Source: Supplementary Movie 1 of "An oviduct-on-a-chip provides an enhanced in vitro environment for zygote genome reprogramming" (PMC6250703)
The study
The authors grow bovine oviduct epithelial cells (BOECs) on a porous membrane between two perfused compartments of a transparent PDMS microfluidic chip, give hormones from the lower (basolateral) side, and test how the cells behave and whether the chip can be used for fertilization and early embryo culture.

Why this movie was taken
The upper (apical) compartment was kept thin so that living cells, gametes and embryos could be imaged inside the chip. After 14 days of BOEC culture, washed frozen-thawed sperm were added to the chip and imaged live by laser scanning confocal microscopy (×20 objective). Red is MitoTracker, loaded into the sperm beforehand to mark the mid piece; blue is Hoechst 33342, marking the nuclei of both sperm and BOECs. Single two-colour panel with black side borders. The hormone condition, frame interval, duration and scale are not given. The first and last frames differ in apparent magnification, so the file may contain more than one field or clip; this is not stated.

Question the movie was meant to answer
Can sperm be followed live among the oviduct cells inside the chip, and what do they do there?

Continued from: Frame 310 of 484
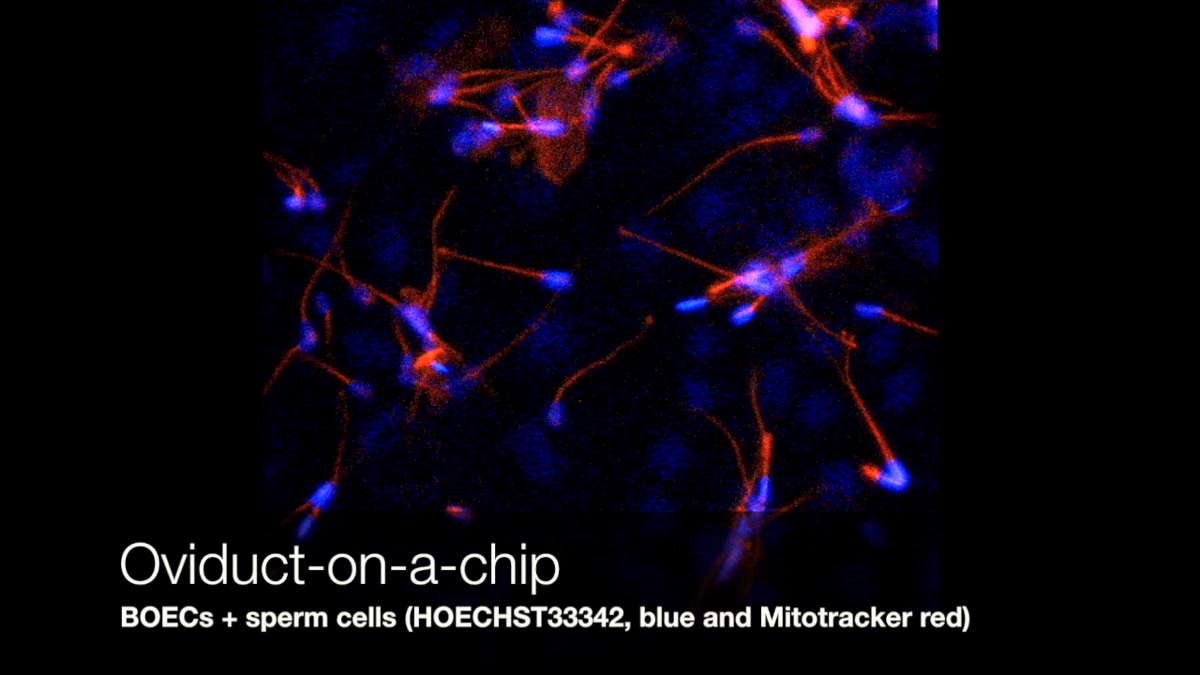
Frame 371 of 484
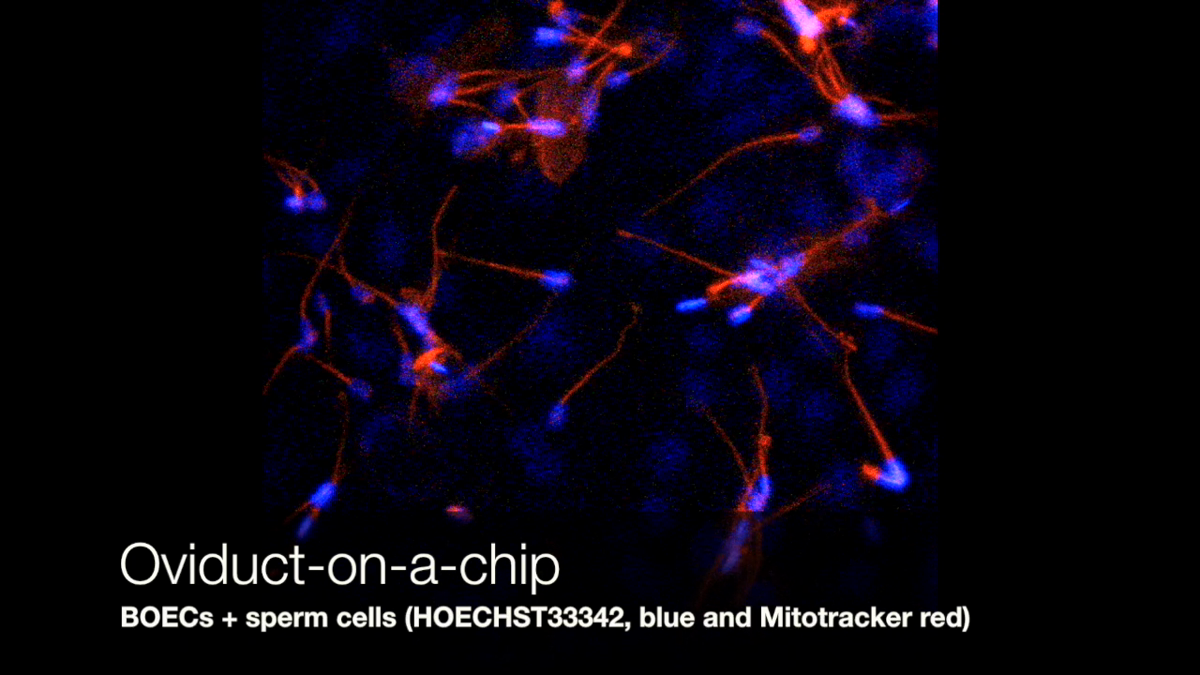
The lone sperm below the central group now looks weakly motile while its head stays attached. Its flagellum alternates between two shapes: it arches near the head, straightens there for about three scans while a bend appears nearer the tip, arches again for about three, then returns to the distal bend. The tip shifts modestly each time. Bending driven by dynein probably explains this, but the scans are too sparse to trace a wave or measure a beat.

The lower cluster beats on its own rhythm. The strongly labelled segment is long and short in alternate scans, while the thin flagellum beside it and the tail above the segment bend on a six-scan cycle, so the whole pattern repeats every six scans. Such locked movements suggest that the sperm are mechanically coupled, or that one beat is being sampled in several parts. They do not keep step with the lone sperm, and the rest of the field lacks the rhythm, which argues against shared fluid motion or focus drift.

No sperm detaches, and the BOECs show no visible response. Attachment therefore persists through this weak bending, although agglutination within clusters remains possible.

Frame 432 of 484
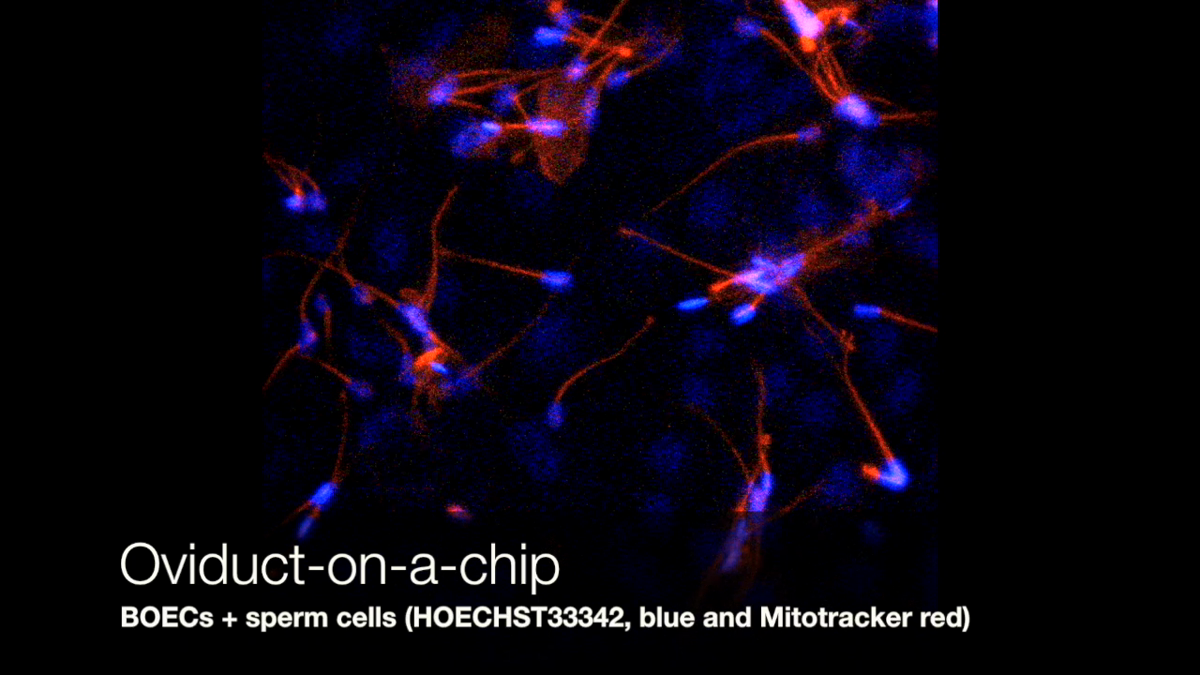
The lone sperm below the central group again shifts its flagellar bend while its head stays attached. The straight base and distal bend hold for the first half of the interval, then give way to an arch close to the head. The distal bend comes back for a single scan and the arch returns for the rest. With each change the head tilts by roughly fifteen degrees but moves less than a tenth of its length, so the attachment probably acts as a small pivot rather than a rigid bond. Weak dynein-driven bending still explains this best. The shapes last from one scan to about ten, so this looks like irregular switching, although a beat sampled at similar phases could also look held.

In the lower cluster, the strongly labelled segment keeps alternating between long and short while the thin flagellum straightens and curves on its slower cycle, so that weak beating continues. No sperm detaches or joins a cluster, and the BOECs show no visible response, so attachment outlasts this feeble motility.

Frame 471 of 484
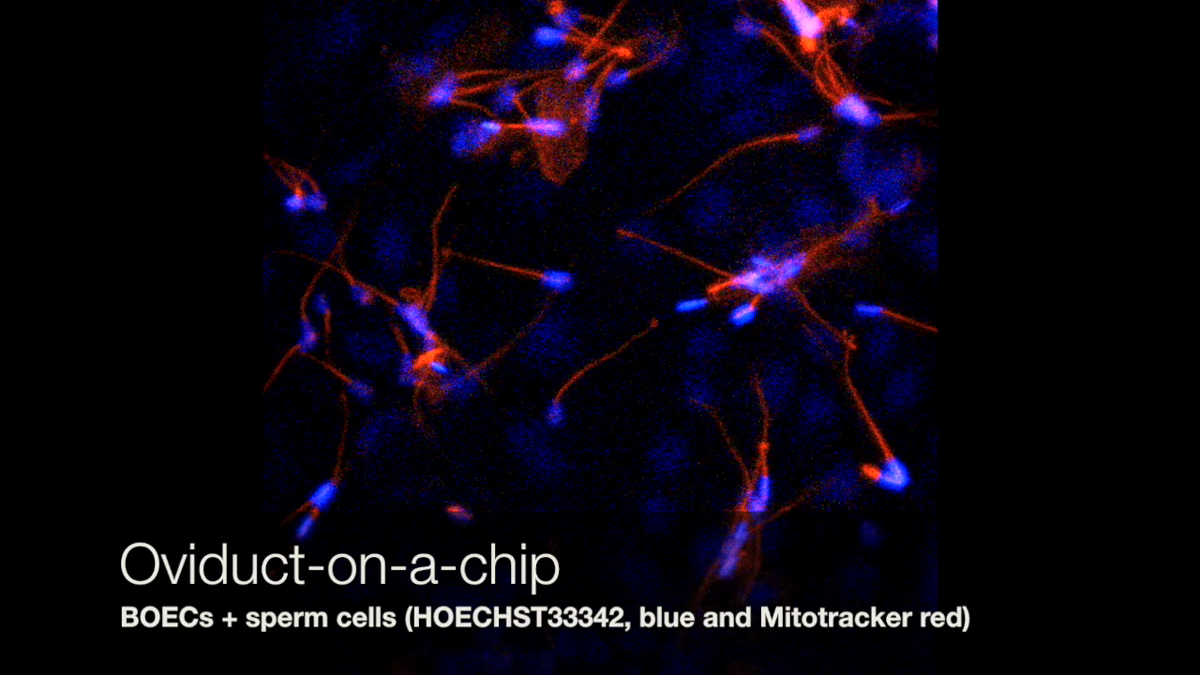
The lone sperm below the central group keeps one shape throughout: its flagellum stays arched near the held head, with only small changes farther along the tail. After its earlier switches, this is a quiet spell. It may have paused, be losing what motility it had, or be caught at similar phases of a beat.

The lower cluster still moves. Its thin flagellum curves, straightens and curves again on the same six-scan cycle as before, so weak beating persists there while the lone sperm is quiet. The strongly labelled segment at first keeps alternating between long and short, then becomes less regular and changes less. That segment may have tilted or shifted its contact with its neighbours, or its own movement may be weakening.

No sperm detaches or joins a group, and the BOECs show no visible response. In this field the chip thus holds sperm among its epithelial cells with little motility, but the movie cannot separate specific glycan binding from nonspecific sticking or, within clusters, agglutination, and it shows no release.

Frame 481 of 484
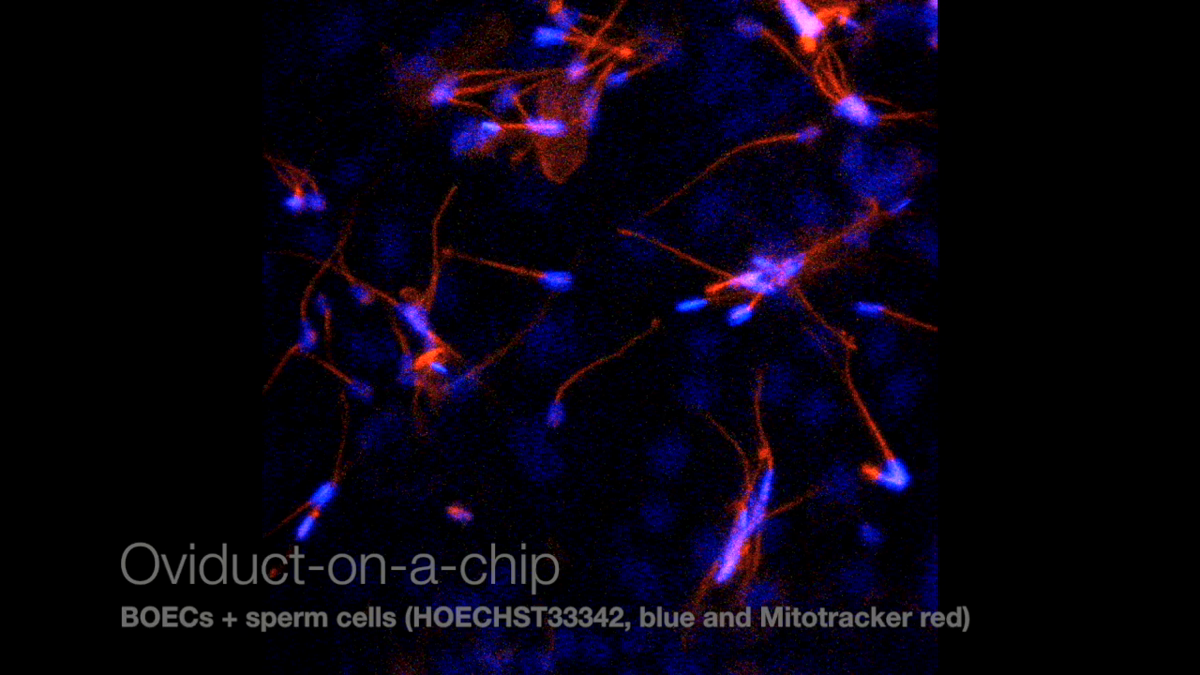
The lone sperm below the central group does not change its bend: the arch near its held head persists through the few new scans here. In the lower cluster, the thin flagellum stays nearly straight for most of the interval and is curved at the end, as its established cycle would predict, with no matching change in the lone sperm. Weak beating therefore continues in at least one place while other sperm are still.

The sperm heads of the lower cluster, and the BOEC nuclei around them, become more visible mainly because the dark caption backing fades; they are not gaining stain or new members.

No sperm detaches or joins a group, and the BOECs show no visible response. The chip therefore allows live tracking of sperm held among oviduct cells, some still beating, but without a control surface or blocked glycans it cannot show that this retention is specific reservoir binding.

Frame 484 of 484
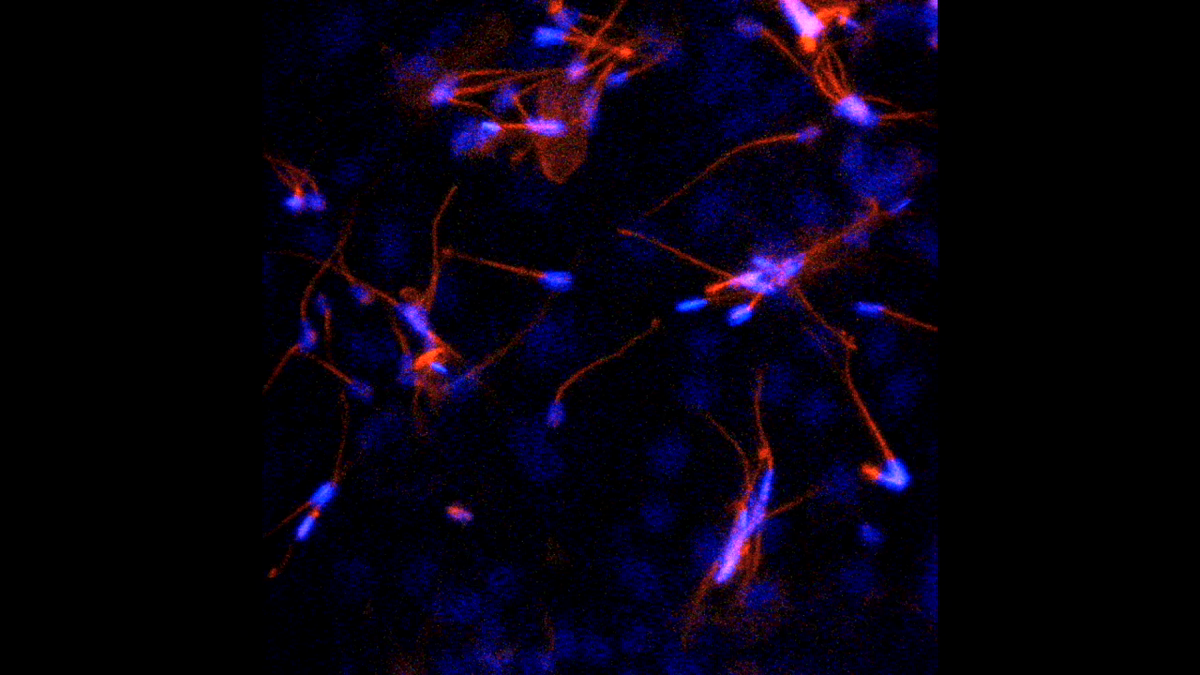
Neither the sperm nor the epithelium visibly changes in these last views. The lone sperm below the central group keeps the same arch near its head, every cluster keeps its heads and tails in place, and even faint strands stay identical while the caption fades. This is one scan held on screen, as at the start, so the stillness is not evidence that any flagellum has stopped or stiffened.

With the caption gone, dim BOEC nuclei are visible across the lower part of the field, where few sperm lie. The epithelium therefore extends beyond the sperm-bearing areas, and retention is patchy. That could reflect local differences in binding sites, or simply where sperm or agglutinated clumps settled.

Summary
Oviduct epithelial cells line the chip, and added sperm lie among them singly or in rosettes, heads together and flagella outward. In the cow, sperm bind oviduct cells by their heads through glycan recognition, while axonemal dynein drives the tail.

In the first recording, one sperm beside a large BOEC nucleus turns its flagellum in one sense around a nearly fixed head, through two full turns and most of a third, slowing until the tail points into the central rosette. It is alive and its attachment holds. Another sperm swings its head to a neighbour's, across it and out on the other side, so that contact did not hold. These are 29 scans shown twice: frames 125 to 248 replay frames 1 to 124, so nothing separated or reunited at frames 125 or 186.

The second, more magnified recording (frames 249 to 484) does not repeat itself and cannot be placed in time after the first. Most sperm there are quiet. One switches between two tail shapes around a held head, and flagella of a lower cluster beat weakly on a regular six-scan cycle. No bound sperm swims away, and the epithelium shows no response. The opening and closing stillness is single scans held on screen.

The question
The movie answers it partly. Individual sperm can be followed live among BOECs: the circling flagellum is clear between frames 6 and 103, the shape-switching sperm between frames 271 and 421, and the lower cluster's beat through most of the second recording. Sperm mostly stay in place, alone or clustered, and a minority visibly move their tails.

What holds them is not shown. Head tethering fits the lone beating sperm best, but nonspecific sticking is possible. Rosettes (frames 1 and 249) could be agglutinated sperm; washed frozen-thawed bovine sperm agglutinate head to head without oviduct cells (PMC7463926). No control surface, glycan block or depth view separates these. The movie shows no release or fertilization, and sparse scans of unstated interval prevent beat rates or retention times.

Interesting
1. Neighbouring sperm differ greatly: one circles its tail while adjacent sperm stay still. The turning resembles head-tethered human sperm, which revolve slowly while beating much faster (PMC5680276), but slow scanning could distort its speed or direction. Stillness could reflect freeze-thaw damage or quieting by binding. Viability dyes and fast imaging of the same sperm, on BOECs and on bare membrane, would test both.

2. MitoTracker is strongest in the mid piece where single tails are clear, but also labels the rest of the flagellum, rounded bodies and some BOECs, including cells beneath sperm clusters (frames 1 and 432). The labelled BOECs do not brighten during either recording, so any transfer came mostly earlier. Dye leakage is likeliest; uptake of sperm material is speculative. Controls would be dye-conditioned medium without sperm, a covalently retained sperm label, and optical sections through the BOECs.

3. The sperm that passes its neighbour moves its head about two head-lengths while the far visible part of its tail shifts about half of one, so its tail may be caught in the central rosette. I am fairly sure of the pivot, less of its cause. Tail sticking could inflate apparent retention. Faster three-dimensional imaging, with flow pulses and blocking glycans, would distinguish tail snagging from head binding.

